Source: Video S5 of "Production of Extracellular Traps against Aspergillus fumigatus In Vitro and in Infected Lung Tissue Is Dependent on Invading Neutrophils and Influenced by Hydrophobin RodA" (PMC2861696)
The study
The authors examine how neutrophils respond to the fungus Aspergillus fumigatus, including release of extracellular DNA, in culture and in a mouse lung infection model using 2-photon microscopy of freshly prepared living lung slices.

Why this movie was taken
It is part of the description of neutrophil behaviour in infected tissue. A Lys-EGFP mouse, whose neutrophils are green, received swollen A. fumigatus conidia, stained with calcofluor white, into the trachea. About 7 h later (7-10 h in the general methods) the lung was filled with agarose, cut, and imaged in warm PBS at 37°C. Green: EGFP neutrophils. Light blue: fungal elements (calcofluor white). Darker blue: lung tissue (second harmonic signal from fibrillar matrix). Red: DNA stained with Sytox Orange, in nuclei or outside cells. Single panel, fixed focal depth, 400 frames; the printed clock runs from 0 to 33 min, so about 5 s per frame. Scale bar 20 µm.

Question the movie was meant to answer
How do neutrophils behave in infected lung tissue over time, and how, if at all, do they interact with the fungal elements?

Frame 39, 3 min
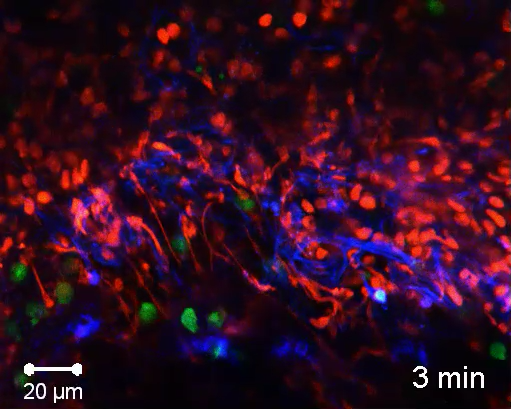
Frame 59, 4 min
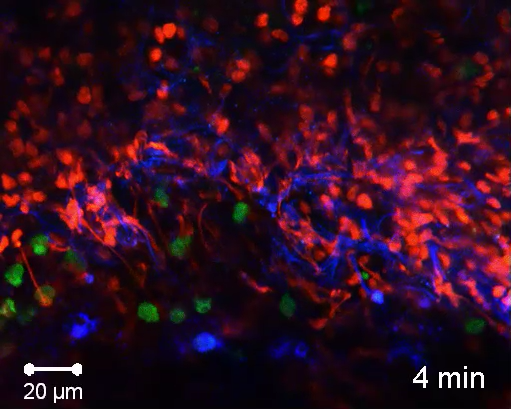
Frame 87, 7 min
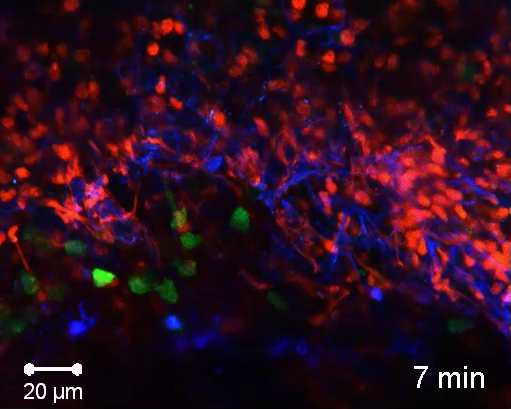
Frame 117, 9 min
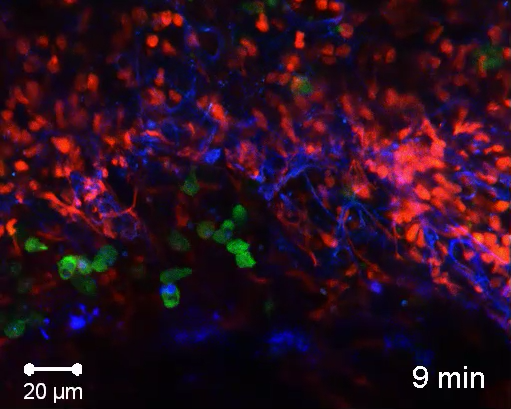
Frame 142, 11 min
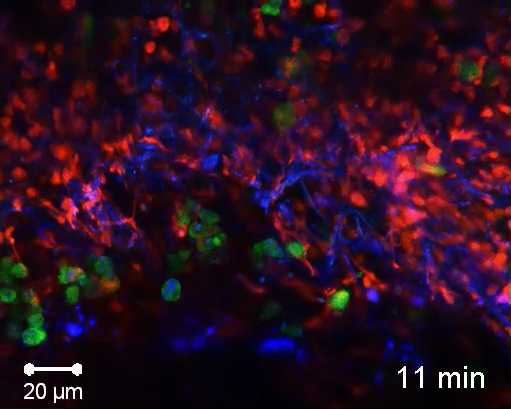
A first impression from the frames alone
A temporary return to a similar depth at 22 min gives a built-in control for neutrophil accumulation. Seen: at about 3 min the plane shows a collagen loop and fan around a stained nucleus, joined to a broad oblique band. This pattern is lost, and a closely similar one returns at about 22-23 min, displaced sideways by several micrometres together with a nearby large nucleus. It is lost again by 24 min. EGFP cells and small calcofluor-bright particles around these landmarks are clearly more numerous at the second visit. Inference: if the depth really matches, at least part of the rise in neutrophils and particles is real accumulation. This would strengthen the recruitment reading that the summary left uncertain.

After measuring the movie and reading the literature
Neutrophils gather at one depth in cut lung
In one movie the microscope view drifted in depth and later came back close to an earlier level, and at that level about three times as many neutrophils were counted as 19 minutes before, so the build-up in this spot is not only a change of view.

Two limits come first. The depth match happens once, in one movie, and the source of the cells could not be tested.

In this slice of Aspergillus-infected lung, green neutrophils become more numerous over 33 minutes while the imaged plane drifts. The rise could therefore have been a change of view. The first reader noticed that a collagen loop around a stained nucleus, seen at 3 min, came back at 22 min, and proposed it as a built-in control.

The same structures do return. Patches of nuclei from f42, searched for across f277, found one dominant match in five of five regions (0.64-0.81, against 0.20-0.34 elsewhere or flipped). Most regions resemble f104-116 best until f259, then switch to f32-80. The match is imperfect: tissue had moved 4-8 um unequally, and a rigid whole-field comparison misses the return.

At the matched plane the whole-field cell count rose from 14.6 (13-17) to 45.6 (42-48), with blue-bright objects excluded; doubling the threshold keeps the tripling. Counts rose in four of four boxes moved with the landmarks, from 1.4 to 11.6 around the loop and 4.3 to 8.5 in the open space. Bright particles rose in three of four. The count held when the plane shifted at f261 (47.9 to 45.6), and the other plane, visited three times, also filled: 20, 49, 61.

One measure is weaker. Green area fell by nearly half across the same shift, and at the matched plane rose only 1.6-2.1 fold. Many late cells are dim, perhaps partly out of focus. The tripling is a count of visible cells, not of cell volume. The further particle jump after f290 coincides with leaving the matched plane and should not be read as arrival.

This does not show recruitment from blood: the lung was excised. Interior track starts (212) far exceed edge starts (32), but interior ends (184) nearly match them, so entry from neighbouring depths is only inferred. Only 35-39% of particles were mostly ringed by green.

S4, with a stable plane, also gains green area (0.76% to 1.64%), as do the drifting S6 and S7. Blob counts in S4 and S7 did not rise, but include nuclei.

The paper calls the depth fixed and does not describe accumulation for this movie, though it does for S6. Figure 5A and 5B show this field with few and then many cells; Figures 4 and 6 do not follow numbers over time. Redistribution in slices is known in spleen. This is a useful control for an ordinary phenomenon.

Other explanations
1. All of the rise is z drift into a cell-rich layer. For: the plane changes; green area falls by nearly half across f261, so depth matters for area. Against: counts hold across that shift, matched counts triple, both planes fill. About 5% for cells. For the particle jump after f290 (50 to 82 per frame at the loose threshold) it is quite possible, as it coincides with leaving the matched plane.
2. The two collagen patterns are different structures. Against: single dominant match in 5 of 5 regions. Under 2%.
3. Residual tilt or stretch brings a crowded neighbour into the boxes. For: unequal shifts of 10-20 px, top strip matches a different early frame. Against: boxes of 110 px or more moved with the landmarks, 4 of 4 rise. About 5% as main cause.
4. Detection changes. For: without blue exclusion the open space is inflated (14.6 v 8.5); late cells are dimmer. Against: late cells being dimmer should lower, not raise, the count; a doubled threshold keeps the tripling (11.6 to 33.4). Under 3% as sole cause.
5. Cells came from the bath or cut face rather than deeper tissue: cannot be separated in one plane.
6. Particles were there but unstained: unlikely, as calcofluor was applied before infection. Particles all carried by neutrophils: not shown, only 35-39% of late detections are more than half ringed by green.

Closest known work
PMC2861696 (source, opened) is nearest: same kind of tissue, accumulation stated for Video S6 but not counted and not depth-controlled. Left as new: a depth-matched count in Video S5.
PMC8089477 (opened): in living spleen slices taken after E. coli challenge, neutrophils relocate and clusters enlarge with no circulation. Same principle, other organ and microbe.
PMC7428289 (opened): intravital imaging of A. fumigatus-infected mouse lung at 16 h, neutrophil motility and closeness to fungus. Same infection, no revisited plane.
PMC7184738, PMC7372224 (search openings only): neutrophil swarming on fungal clusters in vitro and in damaged tissue.

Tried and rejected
- Rigid whole-field matching: does not show the return.
- Blob counts without blue exclusion: inflated; repeated with exclusion and two thresholds.
- Green area as depth-proof measure: rejected, it falls by nearly half across f261.
- Blob counts in S4 and S7: did not rise, include yellow nuclei; area used instead.
- S4 and S5 as the same recording: rejected for the files.
- Edge v interior entry: too fragmented for a flux.
- All particles carried by neutrophils: not shown.
- First correlation run gave no output; repeated at half resolution.

